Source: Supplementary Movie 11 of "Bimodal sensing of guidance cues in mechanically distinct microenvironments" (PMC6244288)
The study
The authors print thin lines of type-I collagen on polyacrylamide gels of defined stiffness, as parallel lines or crossed grids, to mimic aligned fibres or fibre networks. They film human breast carcinoma cells on them and use drugs to test what parts of the cytoskeleton contribute to the cells' response.

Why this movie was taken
It is part of the drug tests on grids. An MDA-MB-468 cell is on an orthogonal collagen grid in 25 nM smifH2, an inhibitor of formins (actin-regulating proteins). The supplement lists the gel as soft (G' = 2.3 kPa); it gives Movie 10 the same description, and a related figure concerns stiff grids, so stiffness is not fully certain. Red is the fluorescently tagged collagen pattern; grey is transmitted light, with no marker in the cell. Lines are 1 µm wide and 15 µm apart; there is no scale bar. Single panel, 67 frames, about 2 min apart, with a printed clock from 00:00 to 02:12 (hours:min).

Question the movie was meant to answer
With formins inhibited, what do the cell's shape and edges do over time in relation to the collagen lines?

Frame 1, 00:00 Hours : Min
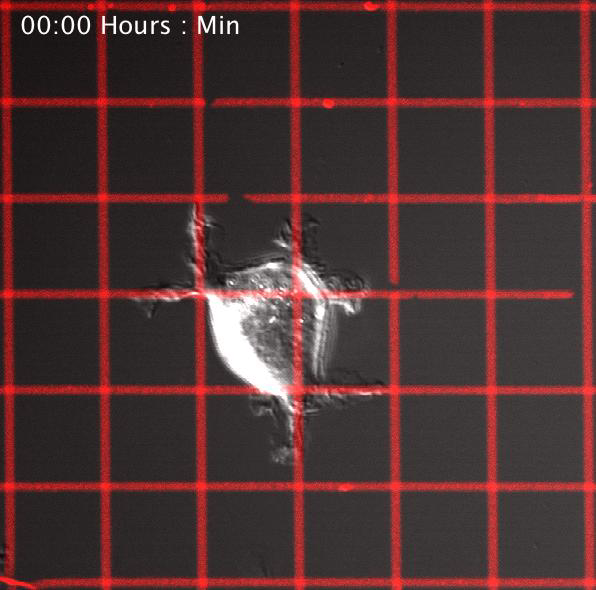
A breast carcinoma cell is gripping a collagen grid on a gel that otherwise offers it little to hold, so adhesion is largely confined to the lines. Cells generally bind collagen through integrins. Actin assembly pushes the edge outward, with Arp2/3 building branched networks for broad, ruffling sheets and formins elongating unbranched filaments for bundles and cables, while myosin II pulls the edge taut between anchors. The experiment asks what shape and edge activity remain when formins are inhibited. The dose is low compared with the micromolar SMIFH2 commonly used, and the compound can also affect some myosins, so neither complete nor purely formin-specific inhibition can be assumed.

At the start the cell is already spread and multipolar. A thick body covers about one grid square and spills into its neighbours, and six arms run from it along collagen in all four grid directions, the longest nearly one 15 µm spacing. Between arms the body's margin bridges bare gel, straight on one flank and bulging on the other, so the cell is not simply tracing the lines. Several arms carry ragged side flaps overhanging the gel, probably ruffling lamellipodia driven by Arp2/3. Opposing arms probably compete, which would hold the cell in place. With no pre-drug frame, none of this can yet be attributed to formin loss.

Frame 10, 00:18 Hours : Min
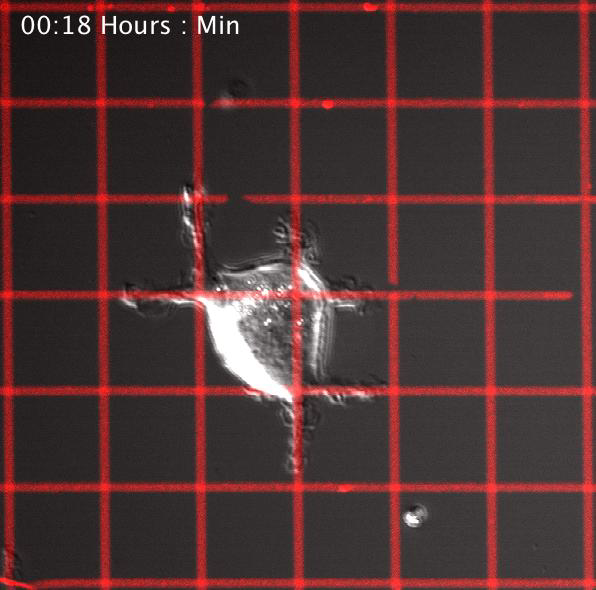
The cell keeps probing vigorously at its arm tips while its body stays put, so actin assembly at the edge clearly continues in the drug. Ragged flaps beside the arms swell, fold and change shape within the 2 min between frames. Those that overhang bare gel do not last, probably because they find no collagen for integrins to hold and are pulled back by retrograde flow. Such quick, sheet-like activity fits Arp2/3-driven ruffling, though nothing here labels it.

Only some of this probing becomes lasting advance. The arm that began just short of the next crossing reaches it by about 00:08 and stays, and a neighbouring arm adds roughly 2 µm along its line. The lowest arm instead gains about 3.5 µm and comes within 1 µm of its crossing by 00:12, then gives back about 2 µm by 00:18, so being on collagen does not by itself make an advance stick. Other tips mostly fluctuate, and a short ragged process now lies on collagen beside the lowest corner. The margins between arms hold nearly the same shape, so tension and adhesion are probably balanced around the cell, which supports competing arms.

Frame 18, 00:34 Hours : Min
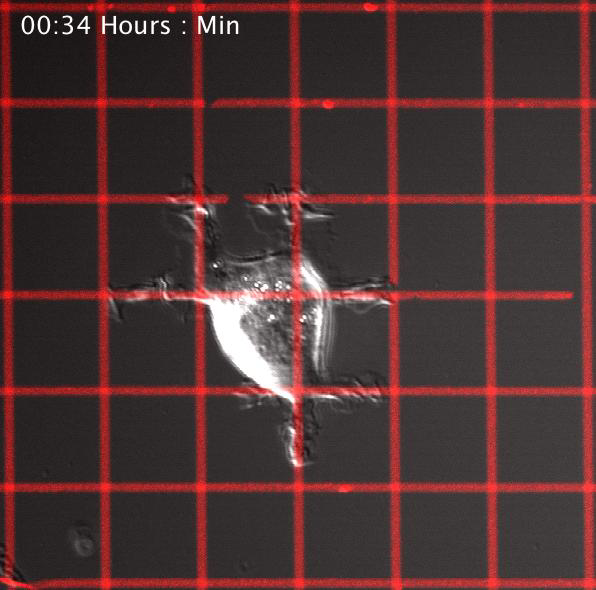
The cell is now turning probing into advance, extending along collagen in three directions while its body stays put. The right upper arm, which had lagged, gains about 4–5 µm, the right side arm about 3 µm and the left side arm about 2 µm. All three reach or nearly reach the next crossing by about 00:32, while the two lower arms gain almost nothing. The left upper arm, which already held its crossing, lengthens little. Protrusion and new adhesion probably outpace retrograde flow at the growing tips, so this dose does not block arm growth along collagen.

At the crossings the upper arms change form. By 00:34 both end in ragged, T-shaped tips spread along the crossing line, probably because integrins can engage collagen on either side. Faint, thin sheets also swing over bare gel around these arms but keep changing outline, consistent with unanchored lamellipodia.

The bridging margins shift by no more than about 1 µm, so the new reach has not yet broken the balance of pull. Collagen contact still guides extension, but without a control its formin dependence cannot be judged.

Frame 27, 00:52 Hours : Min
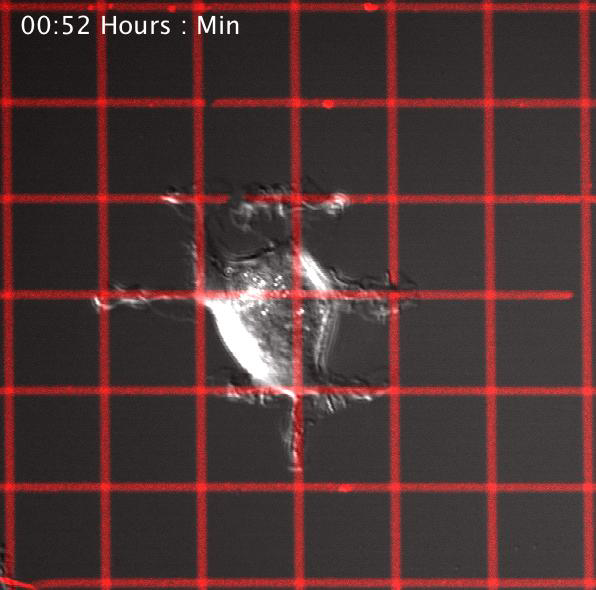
The cell is still widening its grip on the collagen without committing to a direction. Both side arms push past their crossings and continue along the same lines, by roughly 1–2 µm on one side and 3–4 µm on the other. The lower side arm reaches its crossing too, and the short process opposite it lengthens slightly. The longer side arm loses its flaps by about 00:44 and becomes a thin strand, probably pulled taut behind an anchored tip, whereas its opposite stays ragged.

The upper arms instead spread sideways along their crossing line. At 00:42–00:44 a ruffling band spans the break between them, but it has thinned or parted by 00:46, with only faint, ragged material there at 00:52. A lamellipodium can thus probably cross a short collagen gap, but struggles to hold there without integrin attachment.

The body has begun to shift, its contents moving just under 1 µm toward the upper line, while the bulging lower left flank flattens by about 1 µm. Greater tension between neighbouring arms could do this, as could the new upper grip drawing the body along. Nothing here separates myosin II pull from passive tension.

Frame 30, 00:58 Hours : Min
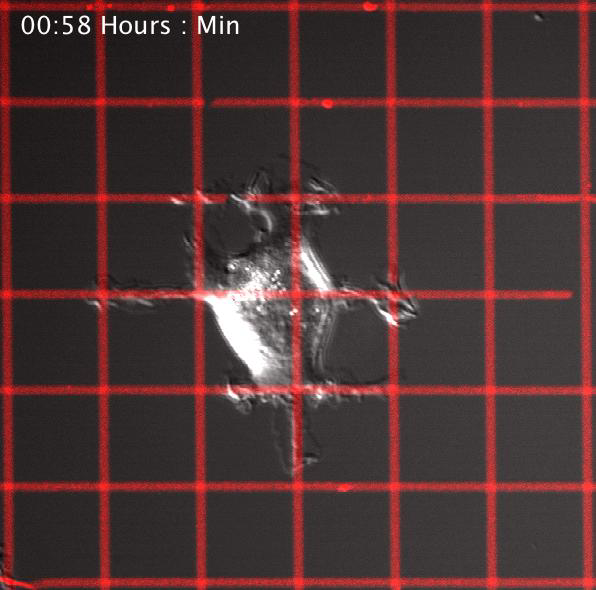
The cell is remodelling the arms it already has, with little net gain along collagen, while its body edges toward the upper line. The side arms swap character. The longer one, recently a thin strand, regains small flaps without gaining reach, so its loss of ruffles was temporary. The opposite arm loses flaps along its shaft while its tip, hardly farther out, gathers into a folded fan around the crossing. Actin assembly has probably become concentrated there, where collagen runs both ways.

The upper arm to the right of the break broadens toward it, membrane spans the break again from about 00:54, and by 00:58 a concave, curled rim runs from beside the break to the arm. Tension between collagen anchors may shape this edge. A faint sheet also swells about 4–6 µm beyond the crossing line over bare gel, while the outer tips of both upper arms draw back by 1–2 µm. The lowest arm widens into flaps without much lengthening.

Broad, sheet-like protrusion therefore persists in the drug, consistent with Arp2/3 activity. The body contents move another 0.8 µm upward and the lower left flank draws in by about 1 µm, so the pull or push toward the broadened upper arms is probably winning slightly.

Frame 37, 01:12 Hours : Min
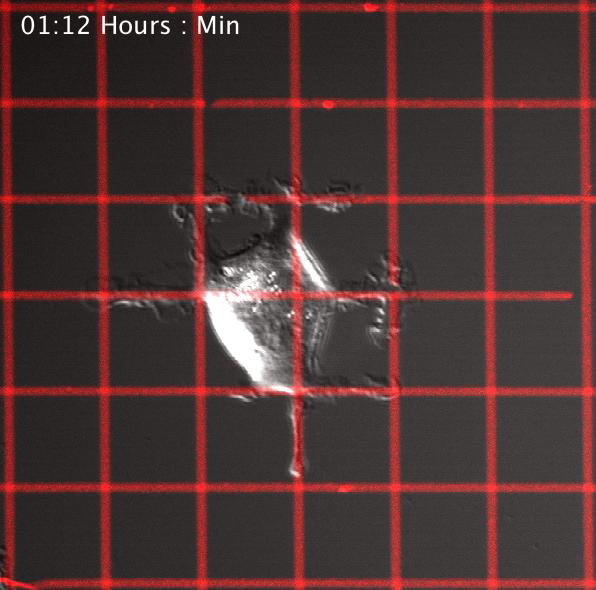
The cell is drawing overhanging membrane back onto collagen and redistributing its arms, without gaining much reach. The lowest arm, broadly flapped at 00:58, collapses by about 01:08 into a thin strand on its line with a small knob at the tip. Its length holds, so the tip is probably anchored while unattached sheets retract.

The right side arm first throws ruffles over bare gel and holds a diagonal strand off its line. By 01:12 it has spread about 6 µm each way along the crossing line, becoming T-shaped like the upper arms. The right upper arm also loses its outer sheet but gains roughly 2–3 µm along its crossing line. Ragged membrane goes on spanning the collagen break through 01:12, its outline changing from frame to frame, so such a span can persist for many minutes, probably because collagen supports it from both ends. Together with the two upper arms and the body it encloses a rounded window of bare gel.

The lower left flank bulges back out by about 1 µm and the body contents shift about 1 µm the same way, while the upper right margin is straighter. Pull is thus probably shifting locally. Sheet-like protrusion clearly continues in the drug, but collagen still largely determines which of it lasts.

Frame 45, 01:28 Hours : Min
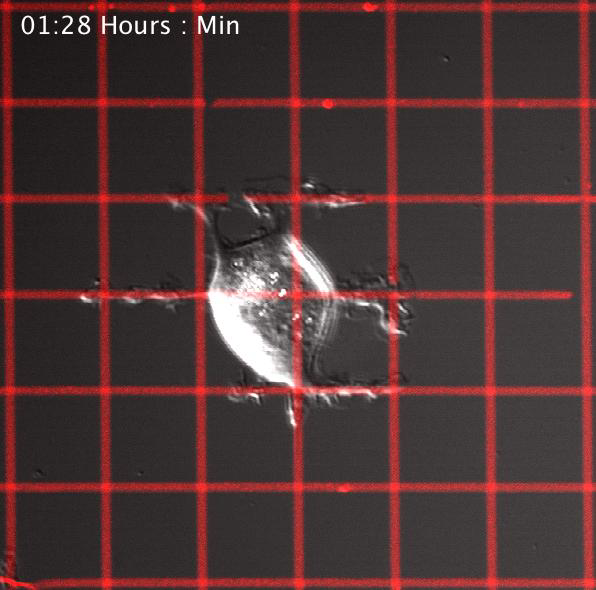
The cell is losing collagen grip at some anchors, and its body rounds slightly in response. The lowest arm, thin and knobbed, creeps back by 2–3 µm up to 01:22, then shortens faster, by about 5 µm in the 6 min to 01:28, leaving less than half. Its tip anchor was therefore temporary: the adhesion probably yielded to tension in the arm, from myosin II or from passive recoil, though nothing here reports either.

Over the same minutes the upper left margin comes off its line. From about 01:22 the lower part of the left upper arm peels away, and by 01:28 it crosses bare gel as a taut strand, still held at the crossing. The adjoining body edge becomes concave and draws in by 2–3 µm, while the opposite flank bulges by about 1 µm and the body contents, which had leaned toward the left, swing back by just under 1 µm. This suggests the balance of pull is changing.

The membrane across the collagen break has parted again by about 01:22. The left side arm loses its overhanging sheets but keeps its reach, whereas the right side arm's tip still throws folds beyond its crossing. Edge ruffling therefore continues at this dose while tension pulls weakened anchors loose.

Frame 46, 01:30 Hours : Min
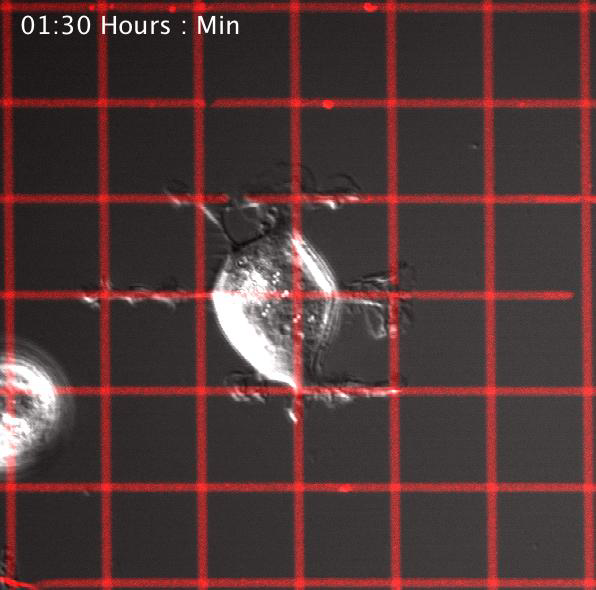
The cell is completing the release of its upper left margin from collagen, and that corner of the body is contracting inward. In 2 min the peeled strand straightens into a diagonal cable across bare gel, still held at its crossing. Its root moves inward by roughly 3 µm, and the adjoining edge, concave at 01:28, now slopes outward toward the left side arm. Faint threads between this edge and the line it left are probably retraction fibres, marking adhesions not yet released. Myosin II pulling against a weakened anchor would explain this, though elastic recoil could contribute.

The lowest arm shortens by about another 1 µm, while the left side arm keeps its reach. Thin sheets again swell about 3–5 µm over bare gel beyond the upper crossing line, and a fold hangs from the right side arm, so ruffling continues during contraction.

A rounded, out-of-focus cell has also appeared at the left edge without touching this one. It has probably drifted in, loosely attached or floating, so it is unlikely to be causing the retraction.

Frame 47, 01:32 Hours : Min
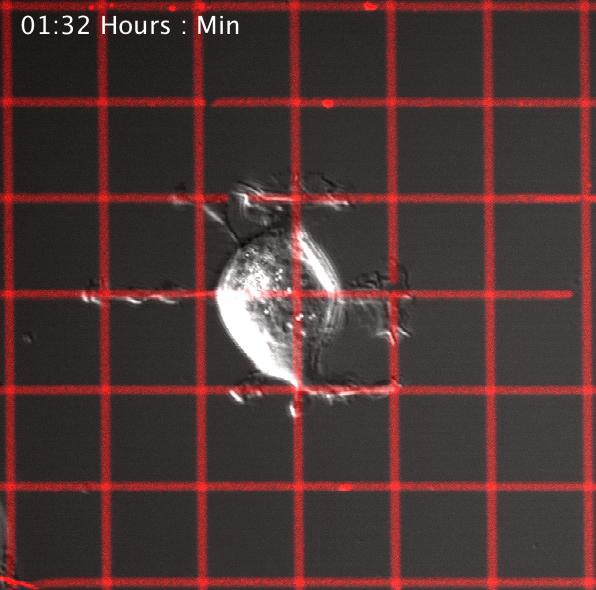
The upper left of the cell is rounding up after its release from collagen. The margin between the diagonal strand and the left side arm is now a smooth convex curve. It has drawn in by a further 1–1.5 µm beside the strand and by just under 1 µm lower on the flank, and the body contents shift about 0.5 µm the same way. The threads thought to be retraction fibres are no longer clear, so those last attachments have probably let go. Cortical tension can shape an edge this way once local anchors are lost. The strand itself still spans to its crossing as distinctly as before, with its ragged tip about 1 µm shorter, so this arm remains anchored at its far end.

The cell has not let go elsewhere: the left side arm keeps its full reach, and the lower arms change little in length. Ruffling also continues, with folded membrane gathering beside the collagen break while the sheet beyond the upper line draws back by 1–2 µm.

The rounded neighbour has almost entirely left the field within 2 min, which supports a drifting, unattached cell.

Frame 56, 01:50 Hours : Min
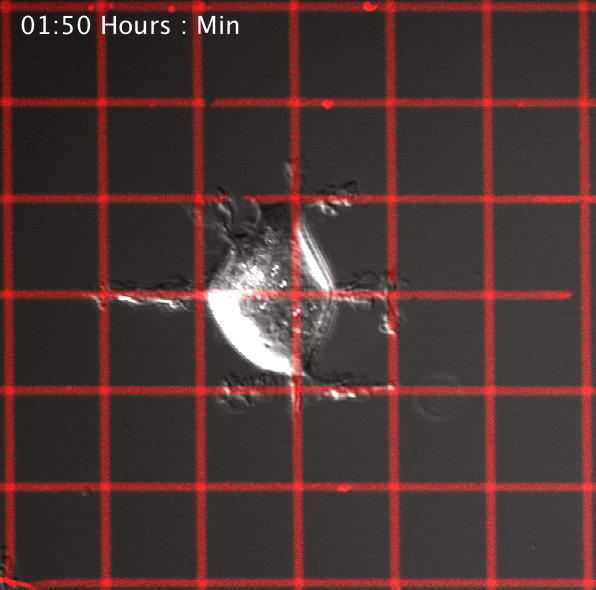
The cell first finishes its upper-left rounding, then spreads back toward collagen there while its lower corner withdraws. From about 01:34 the body fills in toward the upper crossing line, about 4 µm, leaving a concave rim beside the break, probably shaped by tension between attachments. The diagonal strand stays distinct and still spans to its line at 01:44, then fades. By 01:50 it has become a shorter, ragged process ending closer to the break, its old outer tip nearly gone. The left flank draws in slightly more until 01:36 and then bulges back out by 1–2 µm.

Above the upper crossing, a ragged sheet swells to about 7 µm by 01:36, then narrows to a finger about 6 µm long on the vertical line, probably because only membrane held by collagen adhesions persists. Overhanging sheets at the right side arm likewise shrink back toward its T.

The lower corner pulls back about 1–1.5 µm, consistent with contraction and spreading redistributing the body without clear migration. The lower left process becomes more flapped, so ruffling continues in the drug.

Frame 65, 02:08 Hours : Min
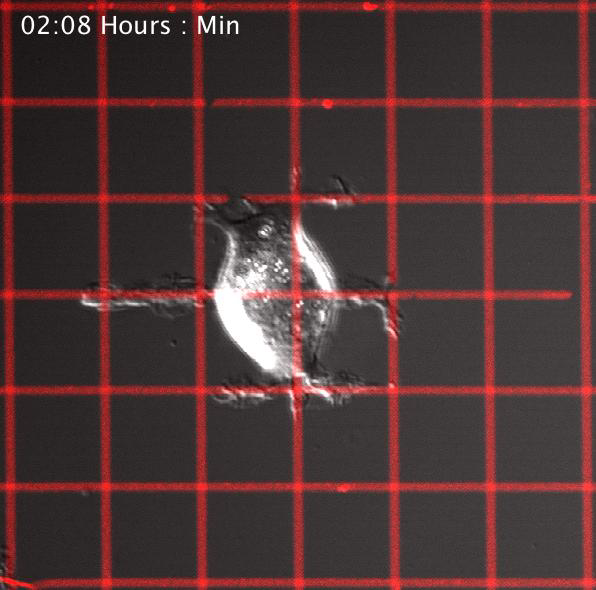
The cell is stretching its body between the upper and lower collagen lines, reversing the recent lower-corner withdrawal and flank bulge. By about 02:00 the lower corner thins and spreads back toward its line, while the lower left flank straightens and draws in by about 1-2 µm. The upper left process regains its crossing around 02:02. The margin below becomes a smooth concave arc, as expected when contractile tension acts between re-established anchors; myosin II probably supplies it, though passive cortical tension could contribute.

Around 02:00-02:02, the outer part of the right side arm leaves its line and cuts the corner over bare gel, still held on the crossing line. Tension has probably outpulled adhesions along the shaft but not at the tip. The opposite arm reaches about 3 µm farther by 02:04, then keeps roughly half that gain as flaps return.

A sheet above the right upper arm swells at 01:56 but shrinks to a small fold. Ruffling, collagen-guided extension and apparent contractility therefore continue in the drug, without net migration.

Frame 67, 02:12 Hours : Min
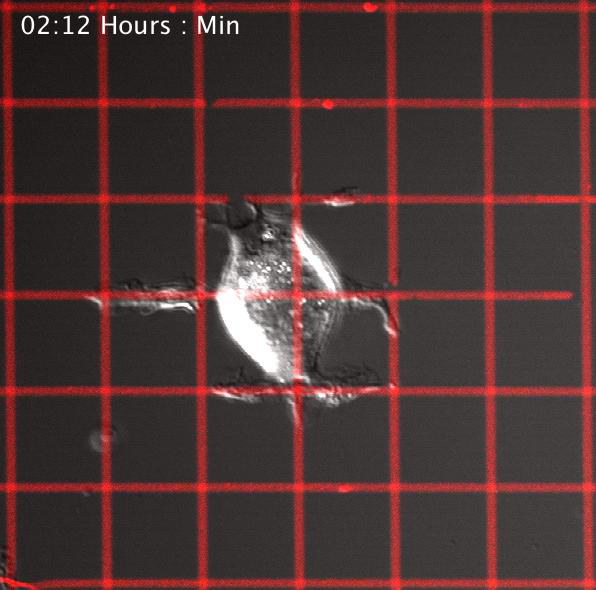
The cell ends the movie as it began: multipolar, pulled along collagen in all four grid directions, and still rebuilding its edges. Below its lower corner, ruffles fan about 3 µm over bare gel at 02:10 and mostly fold back by 02:12, while the short processes there gain up to 1 µm along collagen. The left side arm instead tapers and loses about 1 µm, and the folds above the upper line shrink. At the collagen break, the cell's margin still curves around a small rounded bay, probably bare gel left from the window once enclosed between the upper arms, with a bright ruffle curled along one side. The cell seems to have filled in everywhere along this line except where integrins lack a ligand.

The body shifts only about 0.5–1 µm toward its right flank, so opposing pulls probably still nearly balance. Over the whole recording, collagen mainly selects which protrusions last, while ruffling and apparent tension between anchors continue. Arp2/3-driven assembly could sustain these sheets with formins partly inhibited, but without a matched untreated comparison the drug's contribution remains open.

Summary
The cell grips a collagen grid with several competing arms. Actin assembly pushes out sheets and processes. Collagen, probably through integrins, decides which persist, and tension between anchors probably shapes the margins over bare gel. At 00:00 six arms run in all four grid directions. By 00:32–00:52 most have lengthened to or past the next crossing, and some tips spread along the crossing line, as the right side arm's does by 01:12. Grip then fails locally. The lowest arm shortens by about 7 µm between 01:12 and 01:28, fastest after 01:22, and from 01:22 to 01:32 the upper left margin peels about 6 µm off its line. From about 01:34 the cell spreads back toward the upper line, and the upper left process regains its crossing near 02:02. It is still multipolar at 02:12. Through all this the body creeps rather than migrates: its contents move about 3 µm toward the upper line and its upper margin advances by at least 6 µm, but the cell keeps its place on the grid.

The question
Partly answered. In 25 nM smifH2 the cell keeps a thick, multipolar body whose margins span bare gel, with arms guided by collagen (00:00, 00:52, 02:12). Its edges remain highly active: ragged sheets repeatedly overhang the gel and usually fold back, while lasting extensions mostly lie on lines. So the cell neither aligns along one direction nor simply traces the grid. Retraction and taut strands (01:28, 01:32) show tension but do not prove myosin II activity: a cell in 50 µM blebbistatin (Supplementary Movie 5) has similar taut strands off its lines and bridging margins. The supplement calls this mode low-traction, which the movie does not measure. The other smifH2 cell (Movie 10) shares the ragged, T-shaped arms but has a rounder body, so shape varies. On stiff grids, DMSO cells (Movie 3) often flatten across several squares with short arms, and a CK666 cell (Movie 12) has long smooth edges with only small ruffles at its corners, which fits Arp2/3-driven ruffling here. None is a matched control, since the other movies differ in stiffness or drug and none shows DMSO on a soft grid. The stated dose is also far below the 5–15 µM reported for half-maximal formin inhibition in vitro (PMC8121067) and the 50 µM used in another contact-guidance study (PMC6226003), so how much formin activity was blocked is unknown.

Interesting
1. Arms switch between flapped and thin states with little length change: the left side arm thins by 00:44 and regains flaps by 00:58, and the lowest arm thins by 01:08, about 10 min before it clearly shortens. Sheet activity and anchorage may be controlled separately. Observation fairly sure, mechanism unsure. Test: image F-actin and paxillin, and inhibit Arp2/3 with CK-666.

2. Losing upper left grip does not start migration. As the margin peels, the body contents swing about 2 µm away from it (01:22–01:34), then drift back about 1 µm as the cell respreads by 01:50. Remaining anchors may hold it while local tension release permits new protrusion. Moderately sure of the sequence, speculative about cause. Test: cut one arm by laser during traction force microscopy, with and without blebbistatin.

3. Membrane can span the collagen break for a long time. A first band lasts only about 00:42–00:44, but a second covers the break nearly continuously from about 00:54 to 01:18 before parting by 01:22, and a small bay still marks the break at 02:12. Anchors on both sides may support an unattached sheet. Moderately sure, because the bands are faint. Test: print gaps of graded width, label membrane and integrin, and compare span lifetimes with untreated cells.

